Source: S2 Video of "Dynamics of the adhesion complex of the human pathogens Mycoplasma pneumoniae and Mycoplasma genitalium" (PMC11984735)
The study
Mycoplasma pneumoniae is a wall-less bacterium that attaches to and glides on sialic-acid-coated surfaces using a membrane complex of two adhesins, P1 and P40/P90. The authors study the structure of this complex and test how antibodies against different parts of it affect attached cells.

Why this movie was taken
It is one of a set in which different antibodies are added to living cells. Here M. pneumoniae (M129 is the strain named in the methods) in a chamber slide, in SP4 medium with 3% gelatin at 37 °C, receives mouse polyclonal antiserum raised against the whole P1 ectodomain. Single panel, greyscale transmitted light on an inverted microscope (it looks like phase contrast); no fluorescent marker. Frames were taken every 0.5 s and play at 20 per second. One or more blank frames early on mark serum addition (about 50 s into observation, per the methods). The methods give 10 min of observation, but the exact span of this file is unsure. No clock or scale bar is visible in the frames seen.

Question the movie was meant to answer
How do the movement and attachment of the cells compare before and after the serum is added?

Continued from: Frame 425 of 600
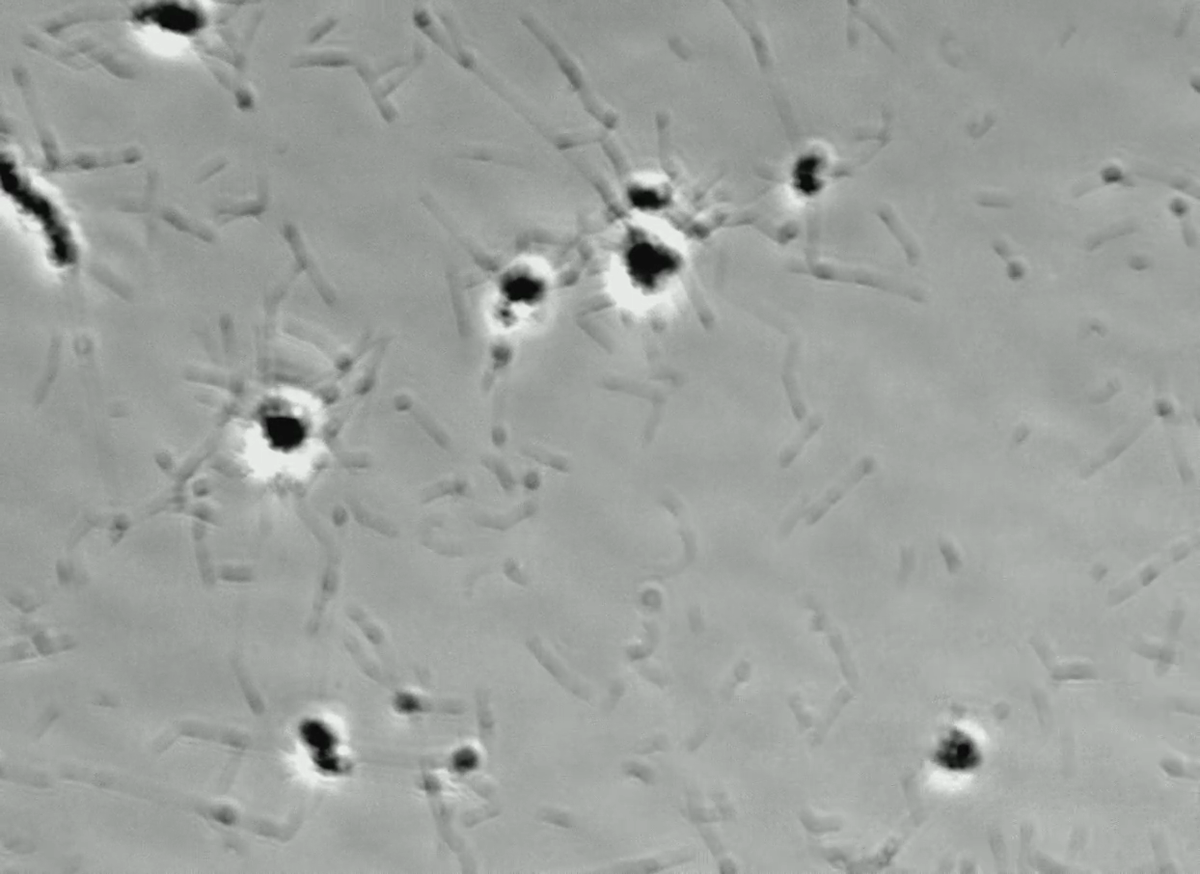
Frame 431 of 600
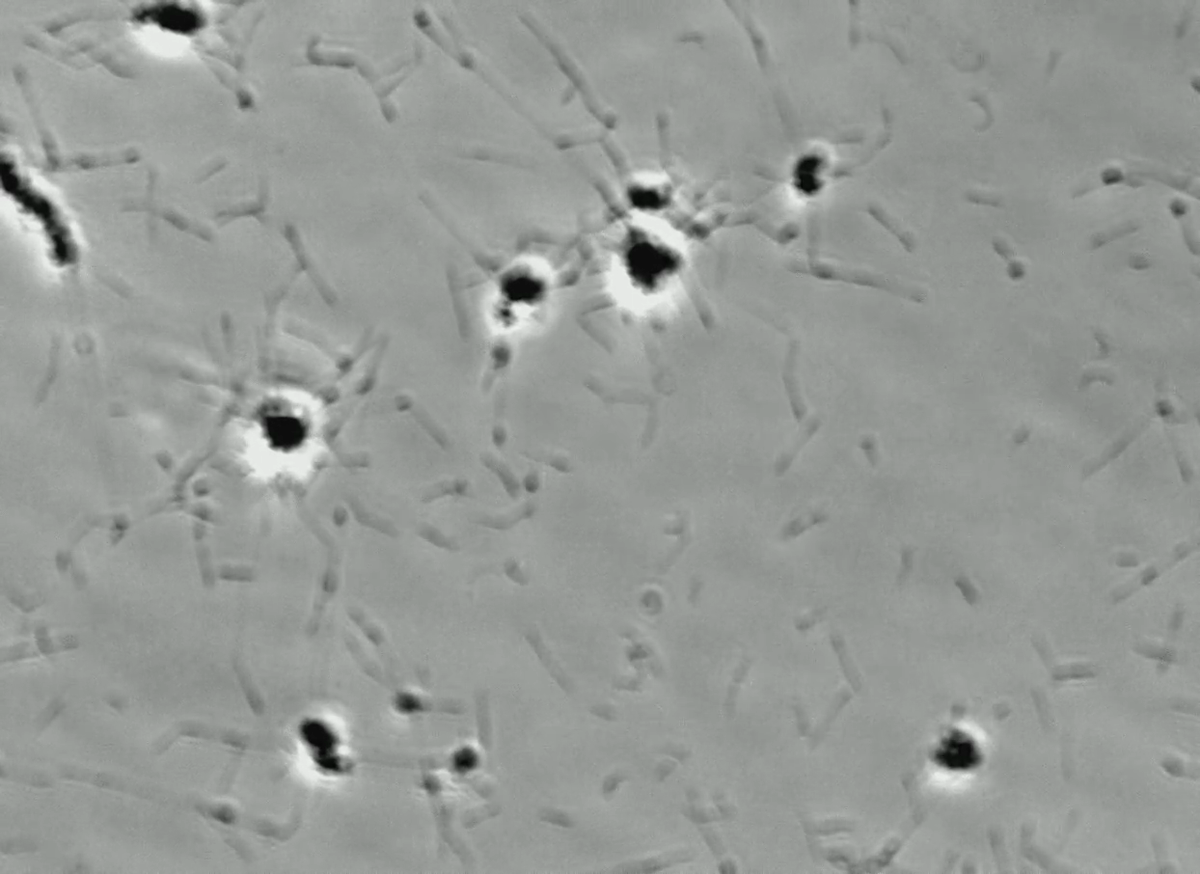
Paired cells are letting go of each other while staying on the glass, so after long exposure antibody has neither locked these contacts nor stopped all P1 cycling. The oblique pair in the open area above the lower-right aggregate, apparently the one I described as settled, pulls apart within about three frames. One member withdraws toward the central clump and turns upright, while the other stays close to its old place. The chain below them also loses its end segment, leaving the V-shaped remainder anchored.

The moving and parked mix persists side by side: one short rod advances by roughly a body length toward the lower-right aggregate, about the pace of moving cells before serum, while its neighbour barely moves. Such cells are now the exception, since 80% of loose cells keep their place over these six frames, against just over half before serum. Unequal antibody blockade could explain this. Farther right, a hooked cell flexes into an arch with little net travel, again suggesting local hold with active bending.

Loose cells do not become fewer and none visibly lifts off. The aggregates hold.

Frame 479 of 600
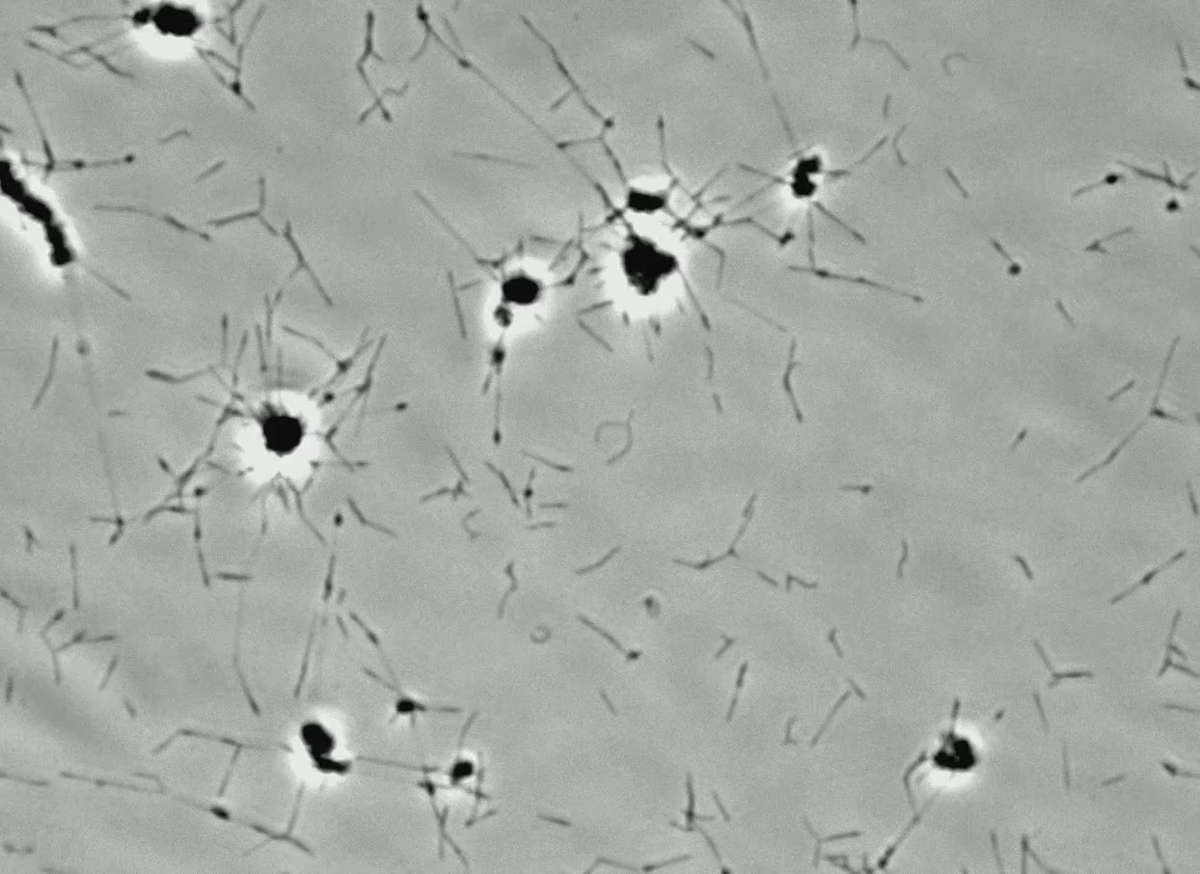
Most of the bacteria are now parked but still attached. About 11% of the loose cells that can be followed advance by more than about 0.3 body length in four frames, against 41% before serum, and the remaining movers cover only about half their earlier stride. When focus sharpens at the end, thin loose rods are plentiful, including above the lower-right aggregate, and within roughly a tenth of their number soon after serum. Antibody has probably left much P1 holding on without completing its pull-and-release cycle, so gliding fails long before adhesion does.

Contacts both break and persist. Right of the large left aggregate, a rod leaves its dark node within about eight frames while the node stays anchored. Below the central clump, a curved cell's site becomes a three-armed group that then holds for at least 16 frames, and a chain near the elongated aggregate at the left edge gains an arm. Antibody bridging could stabilise such joins, but chance meeting remains sufficient, as before serum.

One upper group folds from a bent chain into an upright fork and then barely moves, and rings and arcs persist in the open centre. Local holding with active bending continues, without clear mass release.

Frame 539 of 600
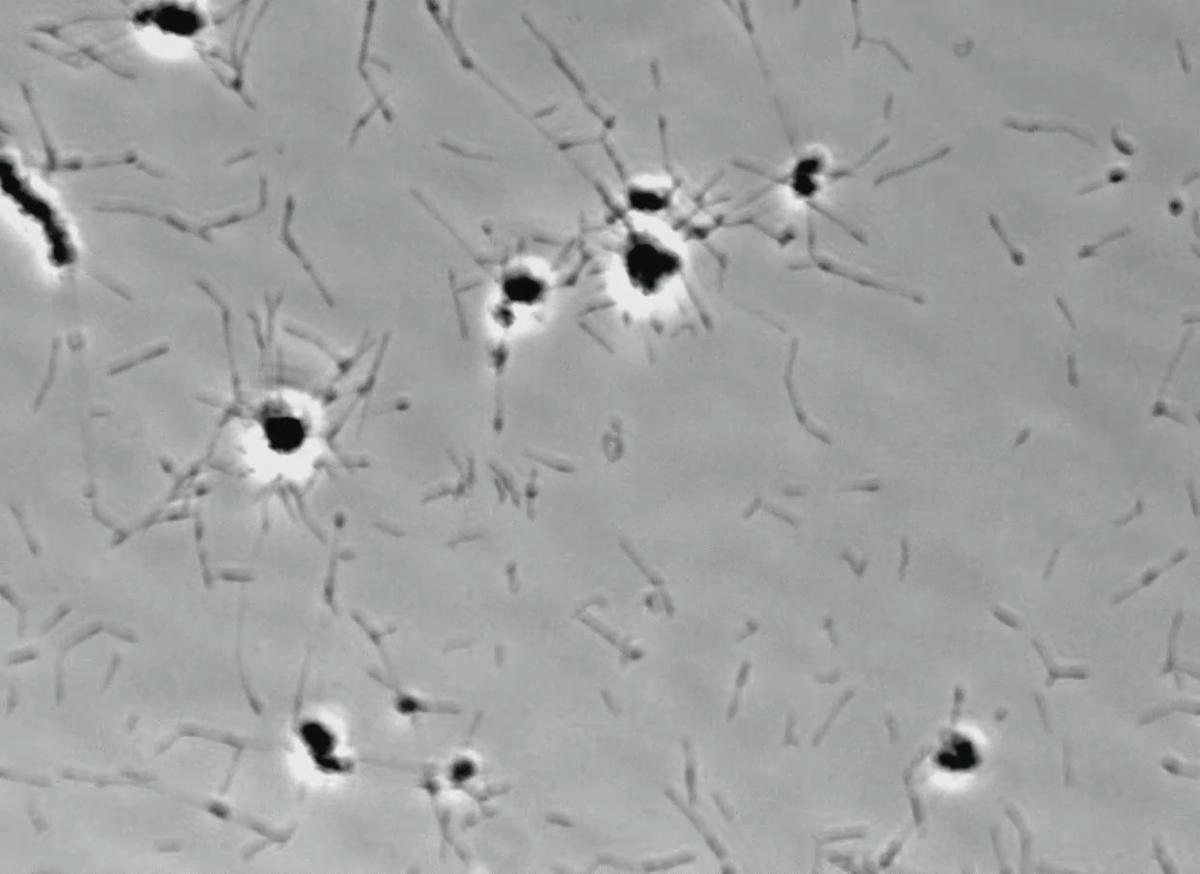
Gliding is largely stalled late in the exposure, while local bending continues. About 10% of the loose cells that can be followed advance appreciably in four frames, against 41% before serum, and nearly four in five keep their place over 23 frames, against about two in five. Much of this interval is sharply focused, so blur does not explain it. The ring-shaped cell in the open centre stays at one site while it narrows to a loop, opens to a hook, closes again and ends compactly coiled. P1 stalled at some contacts but working at others could do this, though one cell cannot prove it.

The threads are flexible tethers. The strand running down to the two-lobed aggregate buckles into waves around frame 509, then is straight again within a few frames, probably as a cell at one end shifted and tension returned. Left of the large aggregate, a T-shaped junction becomes a hook between frames 519 and 529, apparently with its thread still attached.

Other contacts let go: the three-armed group below centre disperses early, and the far-right chain loses its long lower arm. Loose rods remain plentiful, their thicker outlines being softer focus, and aggregate cores hold. General crosslinking and mass release remain unsupported.

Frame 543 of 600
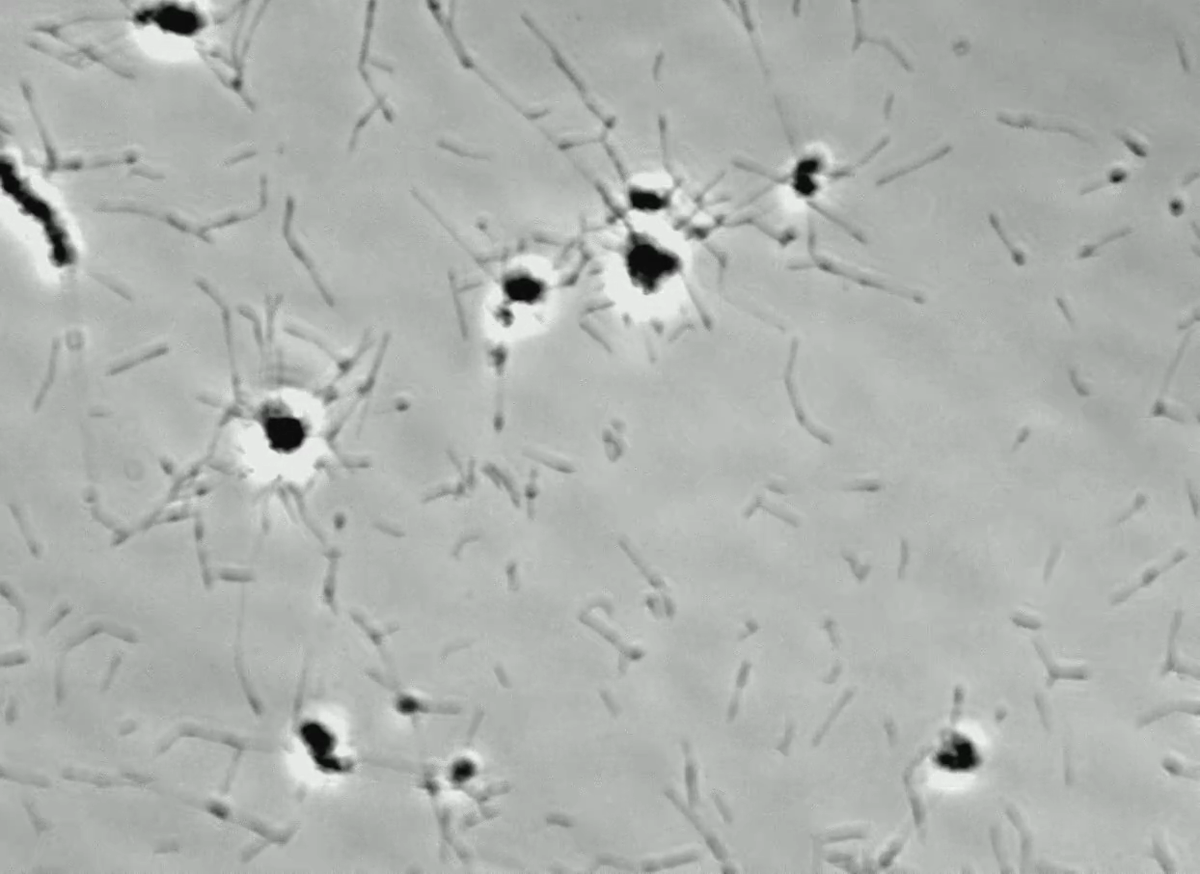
Almost all single cells are now parked, while a minority still flex and creep. Over these four frames 95% of loose cells keep their place, against 57% over four frames before serum; straight rods in the open right half and around the left aggregate keep both place and heading. Gliding has thus nearly stopped while attachment holds. P1 complexes that cannot complete their pull-and-release cycle after binding antibody would explain it; so short an interval could also catch some pauses.

The remaining movement is mostly bending and turning. A straight rod below the upper-right aggregate hooks at its lower end, a short rod above the lower-right aggregate pivots and shifts slightly, and the bent cell at upper right unfolds. The coiled central cell reshapes on its spot. Traction therefore persists in some cells but yields little travel. Anchored chains and aggregate cores hold, without visible release.

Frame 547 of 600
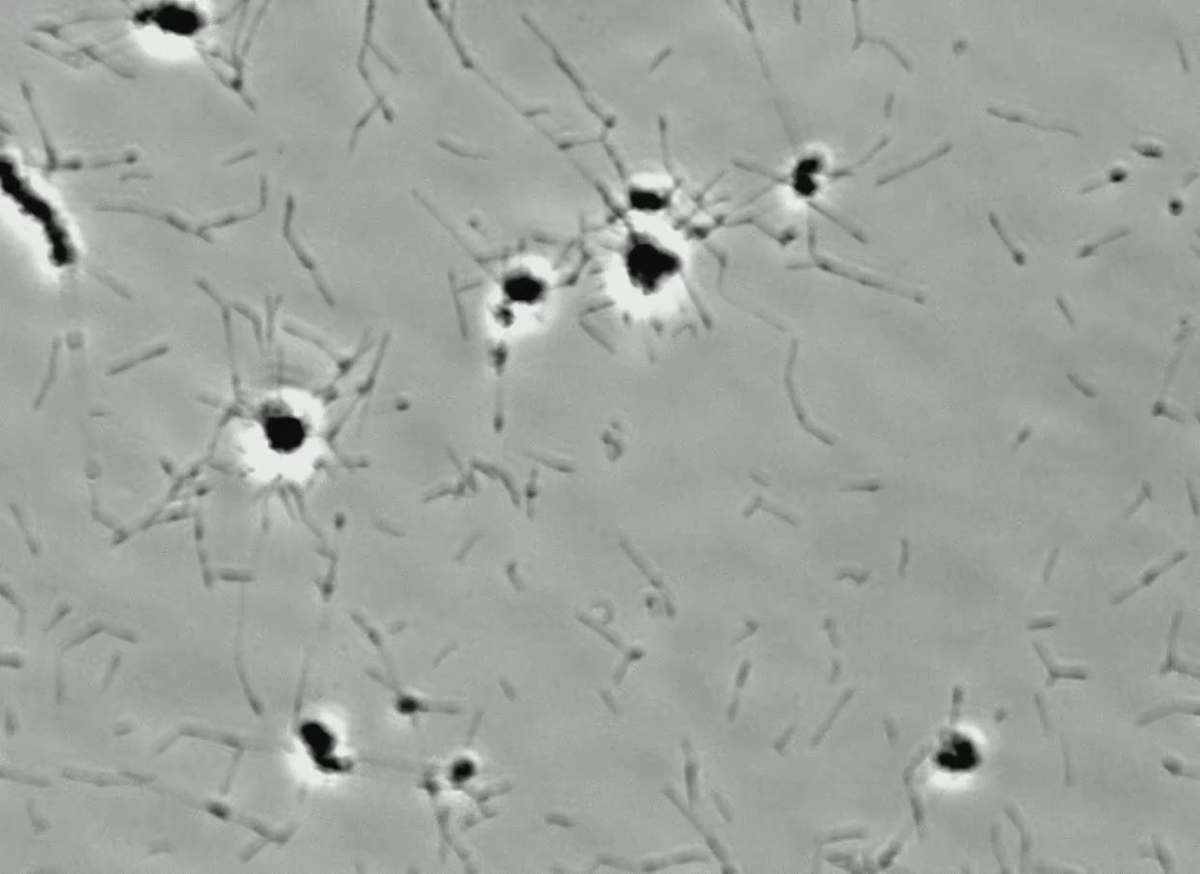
Most single cells remain parked but attached, which extends the stall seen at frame 543 to roughly 8 s in many of the same rods and makes a chance pause of all of them less likely. The straight rods between the upper-right aggregate and the dark round bodies keep place and heading, as do the long bowed cell below that aggregate and most rods around the left aggregate.

What movement remains is mainly pivoting and unbending around a nearly fixed point. The rod beside the dark bodies swings progressively to a new heading, a hooked cell below them straightens over a few frames, and the slender chain nearby shifts and flattens slightly. Some traction or flexing therefore persists without producing travel. Antibody could be holding P1 in a state that grips but cannot complete release, although partial blockade or cells tethered at one end would look similar. Aggregate cores hold, with no visible detachment.

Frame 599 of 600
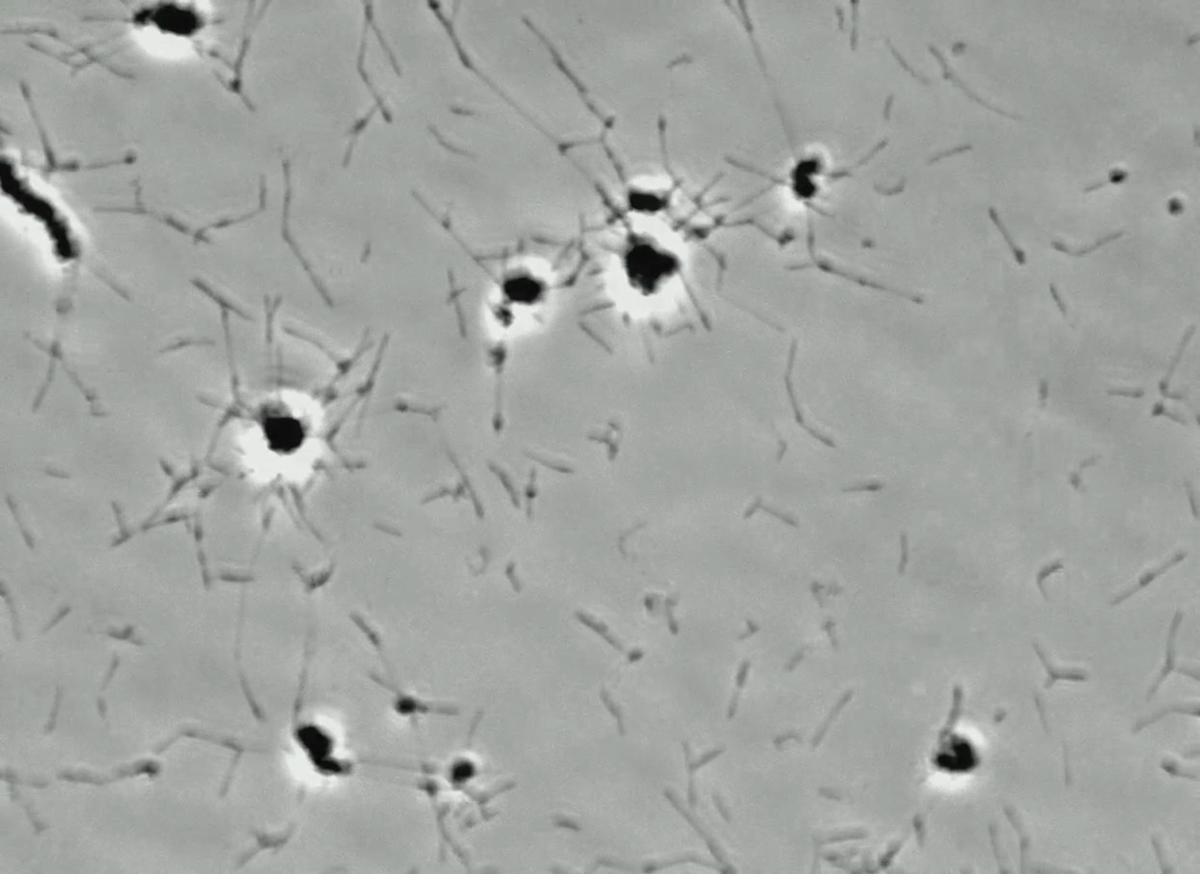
The population ends with attachment largely preserved and most gliding stalled. About 7% of the loose cells that can be followed advance by more than about 0.3 body length in four frames, against 41% before serum, and their stride is about half. Over 46 frames, about three quarters keep their place, whereas before serum only a fifth did. Antibody has probably left many P1 complexes gripping without completing their cycle; a minority of cells still moves, bends or regroups.

Cell contacts stay dynamic near the left aggregates. A rod swings onto the long hanging thread, stays until about frame 576 and is separate by 580. Between frames 562 and 564 the thread gives way near its lower connection: its upper part springs back to little more than half the original span, leaving a rod-like piece on the lower node. So fast a recoil suggests that the tether was under tension, and the shortened strand later leans onto a neighbouring rod. A rod also joins the bent chain above and leaves, while another joins the adjacent chain and stays. Aggregate cores hold, and neither mass release nor general crosslinking is visible.

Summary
*M. pneumoniae* moves by cycling its P1–P40/P90 complex between gripping sialylated glycans, pulling and letting go, so attachment and gliding share one machine. The sialic acid pocket lies on P40/P90 (PMC7560827). Times are uncertain: 0.5 s per frame is stated, but serum near frame 50 fits about 1 s. Before serum (frames 1–47, about 23–46 s), most single cells glided to new places while staying on the surface. In any four frames, 41% of trackable loose cells advanced by more than about 0.3 body length. Just after serum (53–111) the share stayed near 30–38%, so P1 was still largely working. It then fell almost steadily: 32% (111–159), 24% (161–237), 22% (289–365), about 15% (365–425), 11% (431–479), 7% (547–599). Stride was little changed at first and halved by frames 431–479. Loose cells stayed plentiful: apparent losses near frames 159 and 425 coincided with soft focus. Hooks and rings came and went without becoming commoner. Aggregate cores and many anchored chains held throughout.

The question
Movement fell strongly and attachment did not. Over 46 frames, a fifth of loose cells kept their place before serum, over half in frames 161–365 and three quarters at the end. In sharp frames their number late on was within about a tenth of that soon after serum, and no cell was clearly caught detaching. The slowdown was gradual and persisted in sharp frames, so focus does not explain it. This fits antibody leaving P1 complexes gripping but unable to complete their cycle. In other work monoclonal anti-P1 slowed gliding over time but eventually removed gliding cells (PMC4923136); mass release is not seen here. In the companion movie with P40/P90 antiserum, the same measures stayed nearly flat, so adding serum and waiting need not stop gliding. The companion movie with N-terminal P1 antiserum is less useful, because its cells already moved little before addition. No pre-immune serum movie was available, and the field shifted at serum addition, so assigning the stall to anti-P1 antibody remains probable rather than proven.

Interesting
1. Grip outlives travel. Parked cells stayed on the glass, and some flexed on the spot: a ring-shaped cell opened and closed in one place around frames 479–539. In other work free sialyllactose released gliding cells but not non-gliding ones (PMC8498583), so stalled complexes may not let go. Confidence is high for stalling with retention, low for the mechanism. Add sialyllactose after antibody, compare graded Fab with IgG, and include pre-immune serum.

2. Cells are linked by flexible, load-bearing threads. One buckled near frame 509 and straightened within a few frames; another gave way between frames 562 and 564 and recoiled to little more than half its span. They could be stretched division bridges or adhesive tethers. Confidence is high that they flex and can carry tension, low about their origin. Use membrane dye, electron microscopy and tracking from division.

3. Aggregates exchange peripheral cells while their cores hold, and contacts still come apart after bivalent antibody is added. Cell–cell contacts may therefore be mostly weak and not readily crosslinked, or little antibody may reach them. Confidence is moderate for the exchange, low for the cause. Measure contact lifetimes with IgG versus Fab, and image labelled antibody for penetration.

